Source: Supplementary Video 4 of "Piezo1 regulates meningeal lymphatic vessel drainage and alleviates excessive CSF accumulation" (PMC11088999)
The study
The authors study Piezo1, a mechanically activated cation channel, in mouse lymphatics and fluid drainage from the brain. They alter it genetically or with Yoda1, a small-molecule Piezo1 agonist. Part of the work tests collecting lymphatic vessels outside the body.

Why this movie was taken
It is fourth of six videos of one vessel, a collecting lymphatic from mouse flank skin connecting the axillary and inguinal lymph nodes. It was excised, cleaned, tied onto glass pipettes and held at 3 cmH2O. The series goes: Krebs buffer; 2 µM Yoda1 (two videos); this one, after 20 min of Krebs with 100 µM L-NAME, an inhibitor of endothelial nitric oxide synthase (eNOS); then L-NAME plus Yoda1 (two videos). Whether Yoda1 was washed out first is not stated. Single panel, transmitted light, no fluorescent marker. Mouse strain, frame interval, duration and scale are not given for this video; the methods describe diameter recording at 30 Hz and 37 °C.

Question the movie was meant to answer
What does the vessel's diameter do over time in L-NAME, and is there any contractile activity?

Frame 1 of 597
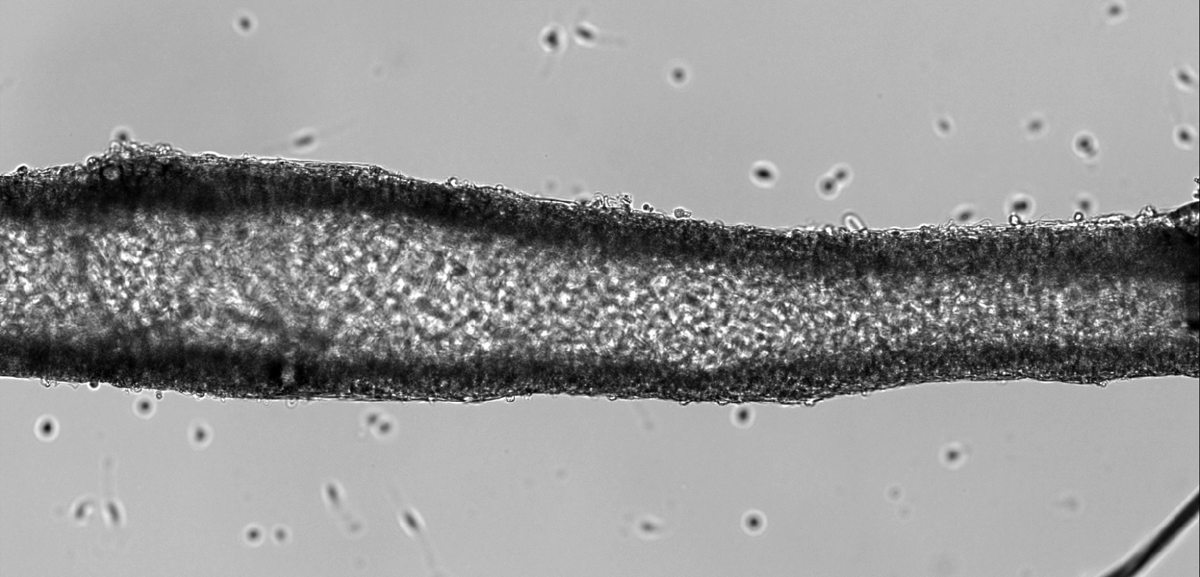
This is a collecting lymphatic, a tube that pumps its own contents. Lymphatic muscle cells wrap an inner endothelium, and one-way valves divide the vessel into segments. From other work, pacemaker depolarisations in the muscle fire action potentials that admit calcium through L-type channels, and gap junctions carry each one along the wall as a brief squeeze. Pressure stretch raises the firing rate. Endothelial nitric oxide opposes this: through cGMP it relaxes the muscle and slows the pacemaker. Piezo1 can admit calcium into the endothelium and so activate eNOS, which is why L-NAME is given before Yoda1 is tested again. This recording sets the baseline with that brake blocked, so tone might rise or beating quicken, although leftover Yoda1 could still act.

At this moment the vessel is distended and its lumen open, held by 3 cmH2O. It is broader in one half and tapers toward the narrower end, where a dark edge is probably the tie or pipette. The dark bands along both sides owe much to refraction at the curved wall, so they overstate its thickness. The broad part very probably houses a valve: a faint curved line crosses it and a dark streak runs from there toward a spot on the wall, and both are sharper in the Krebs and Yoda1 recordings of this same vessel, where they look like the base and edge of a leaflet. One frame cannot separate relaxed filling from steady tone or a contraction in progress; only diameter over time will.

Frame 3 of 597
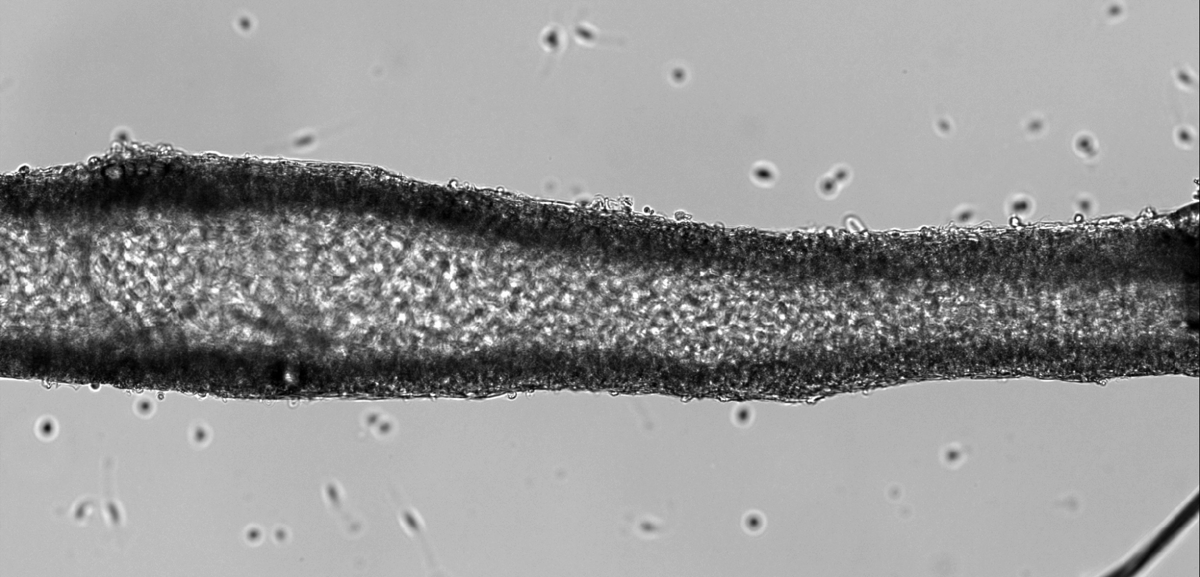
The lymphatic muscle has begun a squeeze that is further along at the narrow end than at the broad one. In the taper both walls move inward together, taking 3-4% off the outer diameter in two frames, and the narrower stretch near the dark edge has lost 2-3%, while the broad half is still at full width. The particles in the bath stay in place, so this is not stage drift, and movement from both sides fits circumferential muscle shortening rather than the tube being shifted. The dark margins also encroach on the lumen, although refraction contributes to that.

A change over so few frames suits a phasic event, in which an action potential raises calcium and activates myosin, better than the slow build-up of tone expected from losing nitric oxide. If this clip spans about two minutes, as the equally long Krebs clip of the same vessel does, it took roughly 0.4 s. The change is small, so further narrowing and then relaxation would be needed to confirm a beat. It would show pumping in L-NAME, not that L-NAME caused it.

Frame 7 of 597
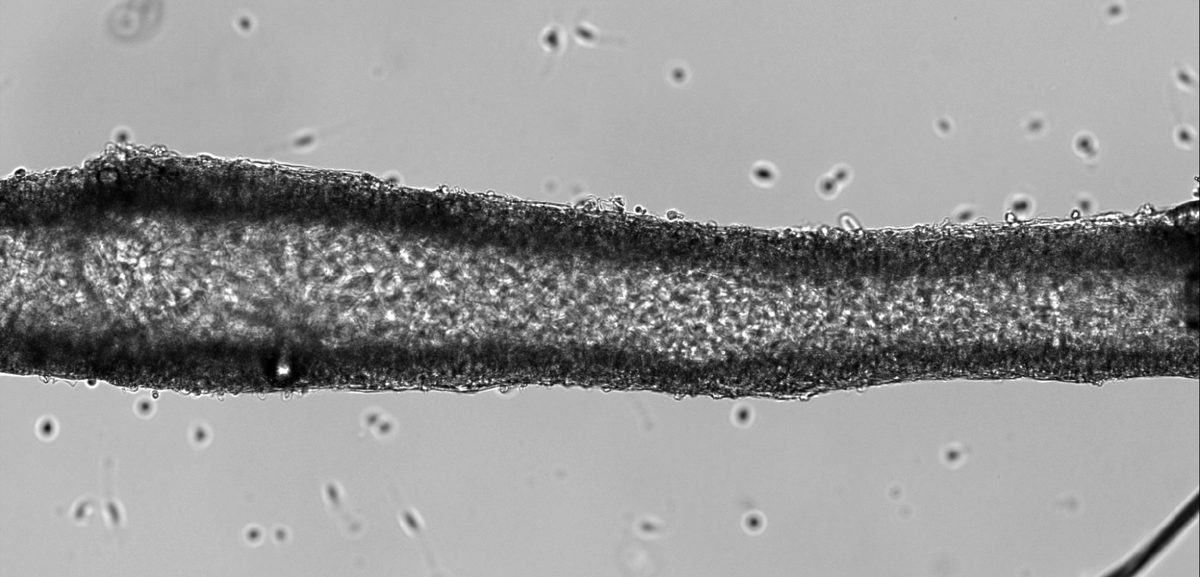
The squeeze has moved on into the broad half, while the end that contracted first is already letting go. Both walls of the broad half keep closing in frame by frame, taking another 5-8% off its outer diameter. The taper has lost a few percent more and is near its tightest. The narrower stretch near the dark edge, which was close to its minimum at the last frame, has widened again by about 2-3%. A contraction passing from the narrow end toward the broad half would give this order, although fluid pushed out of the tightening part probably helps to stretch the wall that has just relaxed.

Cells on the outside of the tapering wall also slide toward the broad half, and those nearer the dark edge slide less. The wall is therefore being drawn lengthwise toward the broad half, as could happen if some muscle cells run obliquely and the dark-edge end is tethered. Continued narrowing strengthens the case for calcium-driven myosin shortening in a phasic beat, but refilling of the broad half must follow to confirm it. The spot on the wall of the broad part gains a brighter centre as the wall closes, as a valve attachment or fold deformed by the squeeze might.

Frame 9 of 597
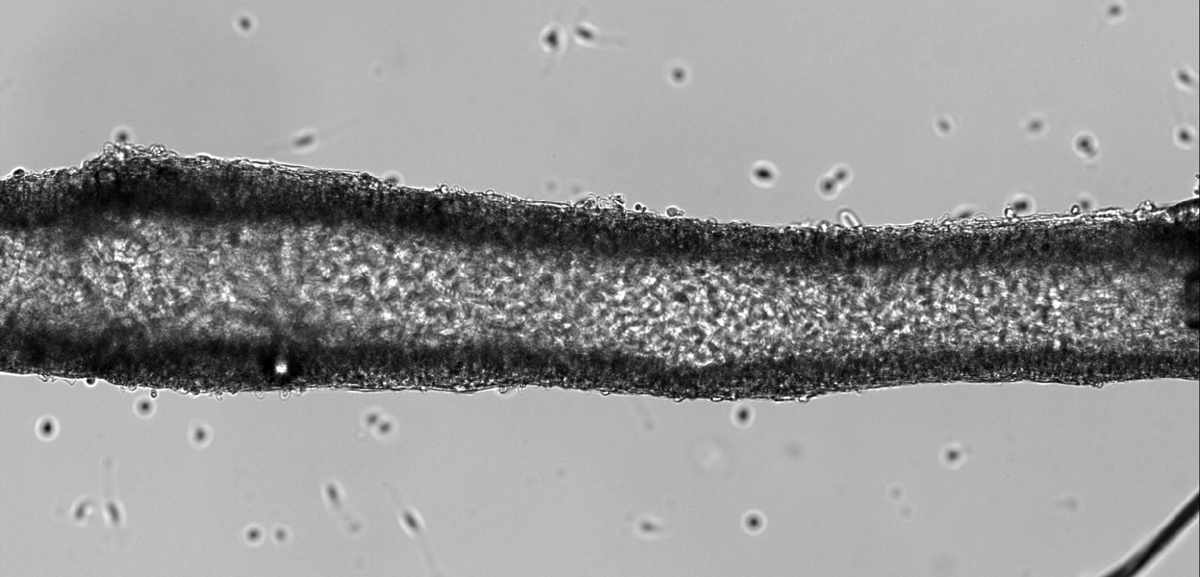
The vessel's two ends are now in opposite parts of the cycle. Muscle in the broad half is near the end of its squeeze, its outer walls closing in only barely, whereas the taper and the narrower stretch are widening. Both walls there step outward over successive frames, by roughly 4-6%, and the bright lumen widens as the dark margins thin, though refraction exaggerates that inner change. The cells on the outer wall have almost stopped sliding toward the broad half, so lengthwise pulling has eased too.

The simplest explanation is that the taper and narrow stretch, which contracted first, are also relaxing first. Fluid driven from the squeezing broad half probably adds to this by distending wall that has just gone slack, since the narrow stretch is now wider than it was at frame 1. Both could be happening. Either way, the wall is not tightening uniformly, as a general rise in tone after nitric oxide loss would predict. The broad half must still refill to complete a beat.

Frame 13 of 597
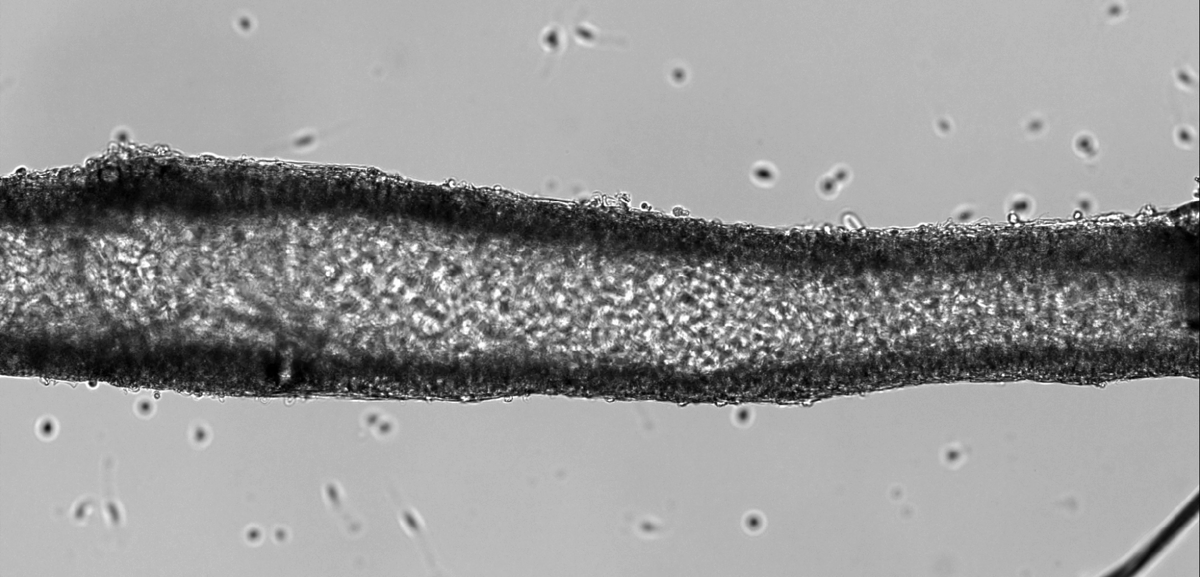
Muscle in the broad half and taper is now letting go, and this stretch of the vessel is refilling. Both walls move outward steadily, regaining roughly 7% of outer diameter where the taper begins, while the bath particles stay put. Cells on the outer wall slide back toward the dark edge, so the lengthwise pull is reversing too. This is the refilling I was waiting for, and it makes a phasic beat, with calcium cleared and myosin disengaging, much more likely than a lasting rise in tone. Further into the broad half the wall has regained only about half as much, and beside the probable valve it has hardly moved in either direction, which would fit a stiffer wall or sparser muscle there.

Meanwhile the narrow stretch by the dark edge has passed its widest point and narrows by 2-3%. Its muscle is probably starting the next squeeze, since it also shortened ahead of the broad half in the first few frames. Passive recoil, returning fluid to the relaxing segment, could contribute. The vessel therefore appears able to beat in L-NAME; whether it does so rhythmically needs further cycles.

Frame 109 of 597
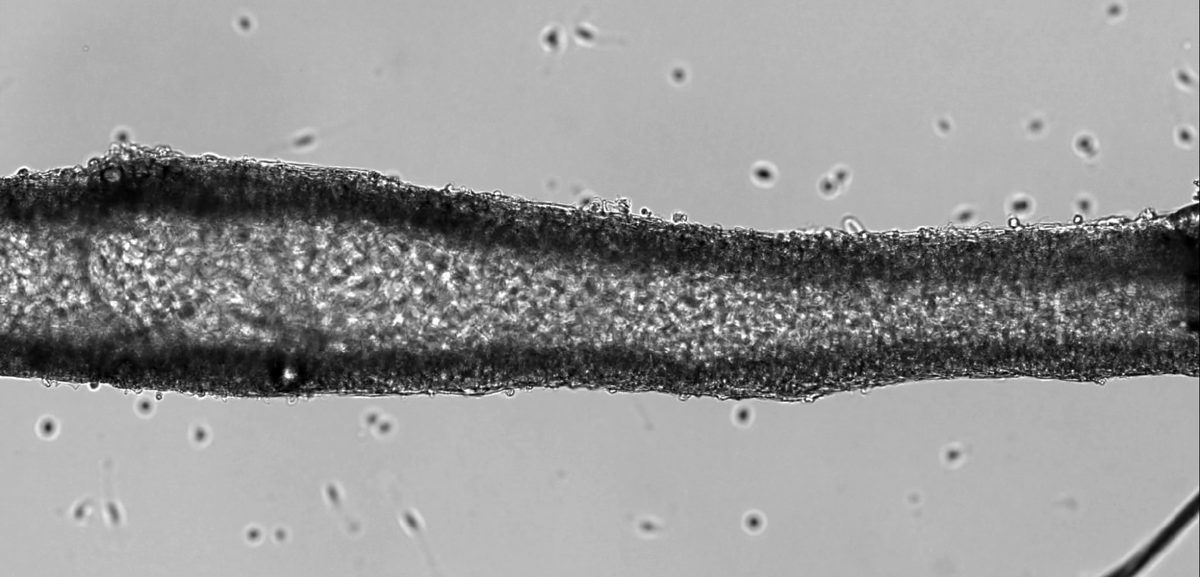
The lymphatic muscle is beating rhythmically in L-NAME, so the single beat I proposed earlier has become a repeating pump cycle. About seven more beats pass, one every 13 frames, and each time the broad half and taper squeeze, refill and begin narrowing again. The filled diameter at each beat stays within about 1% of that in the first beats, so this interval shows little added tone and no fatigue. Pacemaking therefore persists despite eNOS inhibition. In the Krebs recording of this vessel the beats come every 11-15 frames, so L-NAME has not obviously changed the rate.

Each beat takes about 9% off the outer diameter in most of the vessel and about 6% nearer the probable valve. The narrower stretch starts each squeeze about four frames before the broad half, with the taper in between, so it is already filling while the broad half is tight. That graded delay fits a contraction wave better than fluid simply sloshing between two ends, although displaced fluid probably adds to it.

If the clip spans about two minutes like the Krebs one, a cycle lasts about 2.6 s, or some 23 beats per minute. Reading the frames at 30 Hz would give an implausible 150.

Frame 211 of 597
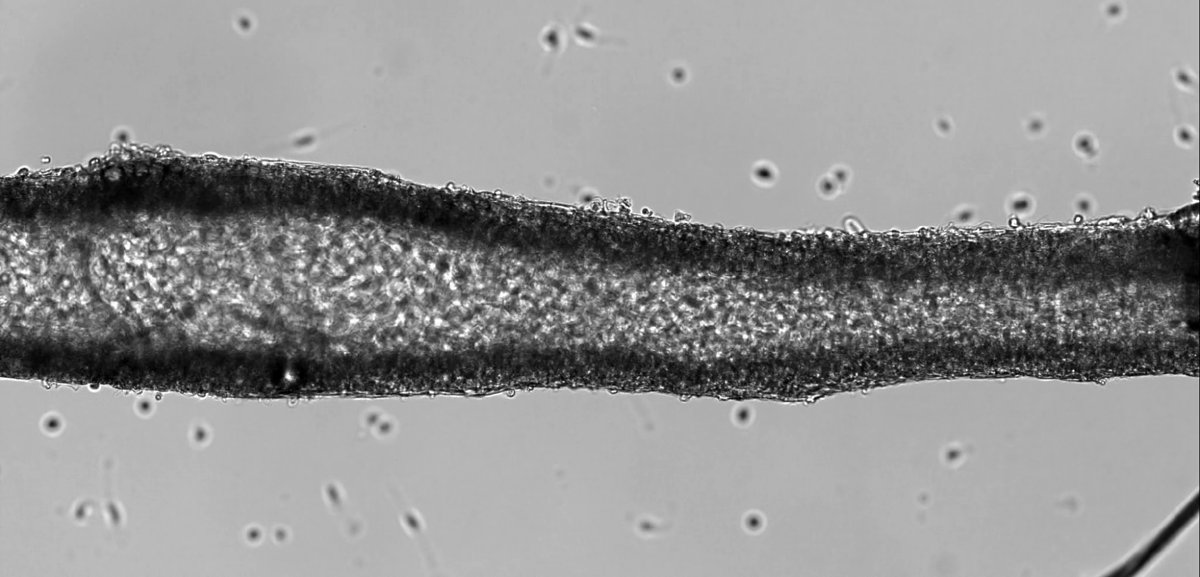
The lymphatic muscle keeps pumping over eight more beats, and toward the end of this stretch its rhythm begins to quicken. The interval holds at about 13 frames until around frame 170, then shortens with each beat to about 12. The vessel still loses roughly 9% of its outer diameter where the broad half meets the taper and returns to within about 1-2% of its earlier filled width. Each beat therefore appears to clear about as much calcium as it admits.

The broad half shows almost no resting plateau: refilling takes roughly as long as squeezing and leads straight into the next squeeze. Such a short pause fits rapid pacemaker firing, which probably limits filling. The Krebs recording of this vessel also shows the interval wandering between 11 and 15 frames, so the quickening probably belongs to the vessel's own rhythm rather than to loss of nitric oxide's brake.

Widening shows first in the narrower stretch and taper and last in the far broad half. This repeated order fits relaxation following a conducted contraction, although returning fluid could add to it.

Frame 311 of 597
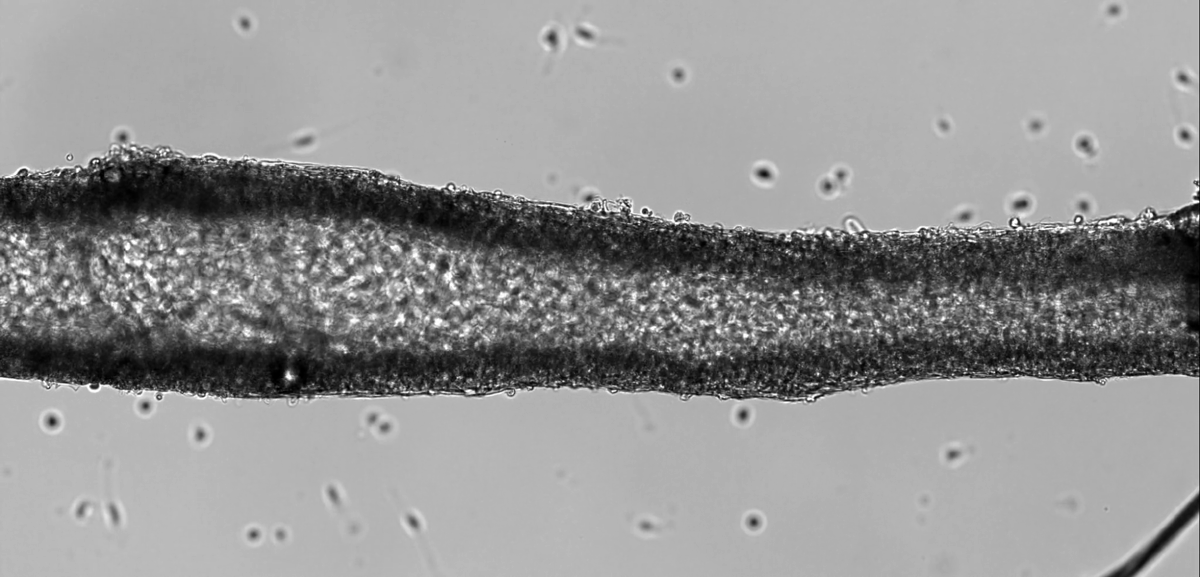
The two ends of the vessel briefly fall out of step: the narrow end beats ten times in this stretch and the broad half only nine. The pacemaker quickens until the narrow stretch squeezes about every 9.5 frames, and each squeeze reaches the broad half later and more weakly, the delay growing from about four frames to more than five. The squeeze that starts near frame 258 runs through the narrow stretch and most of the taper but dies out before the broad half, which instead goes on refilling until frame 265, when its valve-side part is wider than at any earlier time. The next squeeze then takes the whole vessel almost at once, and over the following beats the delay builds up again to about four frames.

A lengthening delay, a dropped beat and a reset look like failing conduction into muscle that has not recovered from the beat before. Two weakly coupled pacemakers slipping by one cycle would look much the same. Shallow contraction just before the drop fits incomplete recovery too, and the pause fits its restoration.

By frame 311 the broad half is pumping deeply again, about every 11-12 frames. The mottled pattern and attached surface cells return to matching places on refilling, so the mottling probably comes from wall cells rather than flowing contents. L-NAME has not produced a steady rise in tone or a lasting stop.

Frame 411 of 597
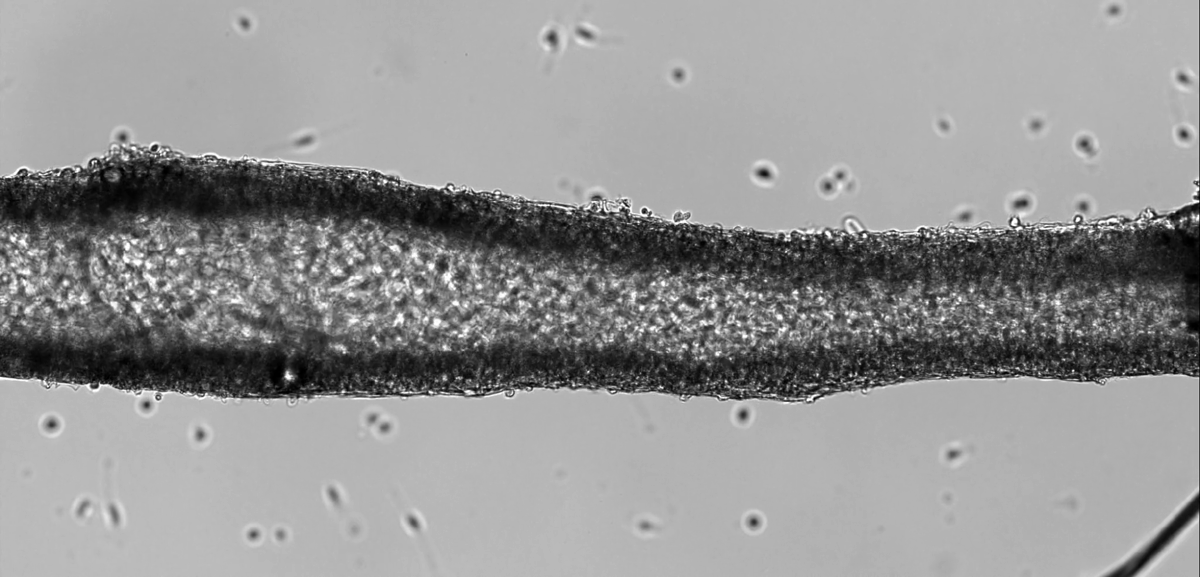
The lymphatic muscle settles back toward its original rhythm over about eight more beats. The interval lengthens from about 12 frames to 13, and each squeeze deepens again, from about 8% toward 9% of outer diameter where the broad half approaches the taper, as the filled width recovers. Slower firing probably leaves more time to refill and to recover excitability. L-NAME is neither silencing the pacemaker nor progressively constricting the wall during this interval.

The sequence within a beat speaks clearly for a travelling contraction. The narrower stretch and taper widen while the broad half is still tight; the broad half fills a few frames later, and by then the taper is already narrowing again. Every squeeze now reaches the broad half, after a steady delay of four to five frames. Because relaxation and the next squeeze follow the same graded order, conduction through muscle gap junctions from a pacemaker on the narrower side is a better explanation than fluid sloshing alone, which should make the two ends simply alternate. Fluid pushed ahead of the wave probably still helps to stretch the relaxed wall. No valve leaflets can be seen working, so rhythmic squeezing does not show how much fluid moves forward.

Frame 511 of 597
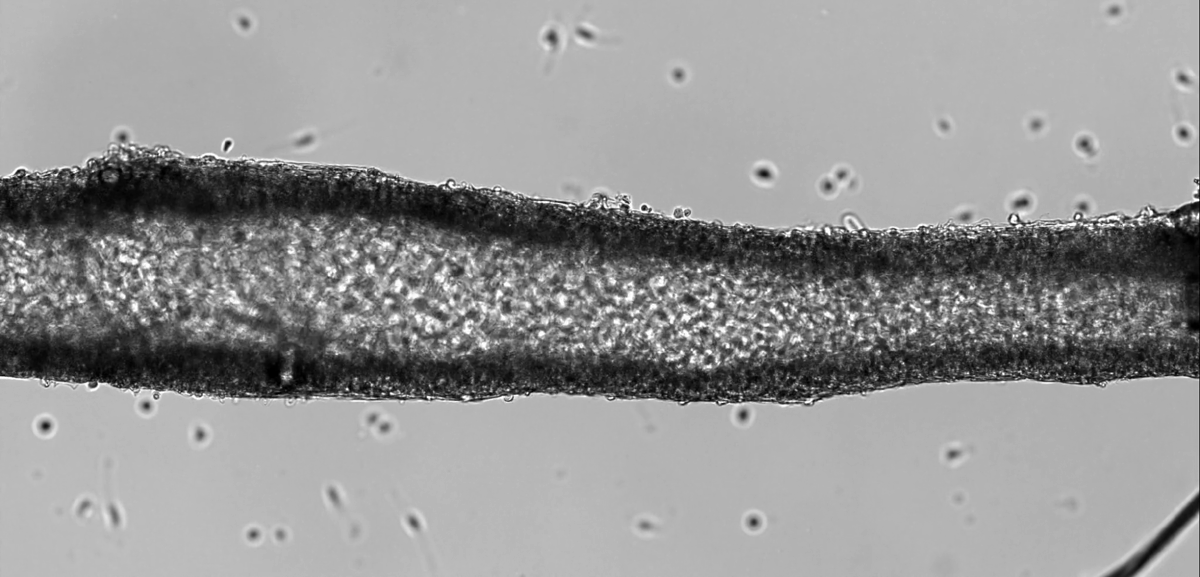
The lymphatic muscle keeps beating on the same terms after about eight more cycles, one every 13 frames, so pumping under eNOS inhibition is stable across this interval. The filled broad half and taper return to nearly their earlier width. The taper's extra width compared with frame 411 reflects a different point in the beat, not lost tone.

Relaxation again starts in the taper and narrower stretch while the broad half is still tight, and the broad half opens a few frames later. The repeated order still favours conduction from the narrower side, with displaced fluid probably helping to stretch the slack wall.

The dark spot on the broad half's wall is always there, and its bright centre flares with each squeeze and fades on refilling. It lies at the end of the streak that looks like a valve leaflet's edge, so it is probably that leaflet's attachment, deformed as the wall closes, although a local fold is not excluded. Yoda1 will therefore be added to an already active vessel, not a quiescent one.

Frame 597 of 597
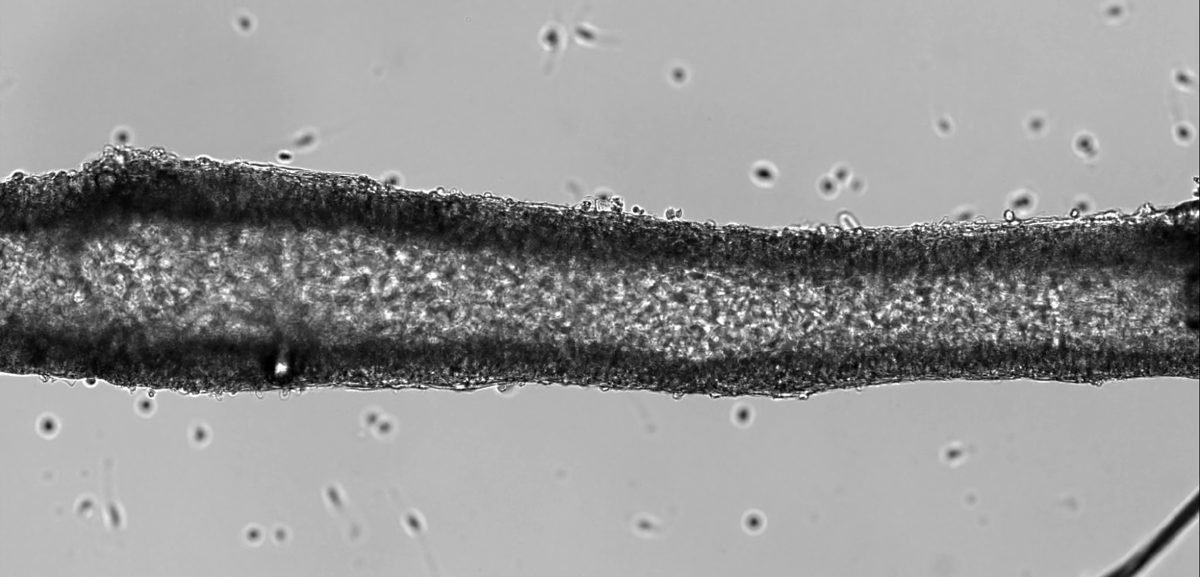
The recording ends with the broad half in mid-squeeze, still pumping after about seven more beats. The broad half and start of the taper are roughly 5-9% narrower than at frame 511, a different point in the same cycle rather than a constriction caused by L-NAME. The last beats still take about 13 frames, and surface cells on the taper slide toward the broad half as it shortens.

In this beat too, the taper narrows while the broad half is still full, supporting conduction from the narrower side. The stretch near the dark edge matches its width at frame 511 only because it has already squeezed and begun to widen again.

The filled and squeezed widths end only about 1% below where they began, so diameter oscillates around a nearly steady level, and rhythmic contraction does not depend on continuing eNOS activity if the block is effective. Against the Krebs recording of this vessel, the filled width is about 3-6% smaller while the number of beats is nearly the same, which would fit a modest gain in tone without a clear change in rate. Any added effect of Yoda1 must be judged against this beating baseline.

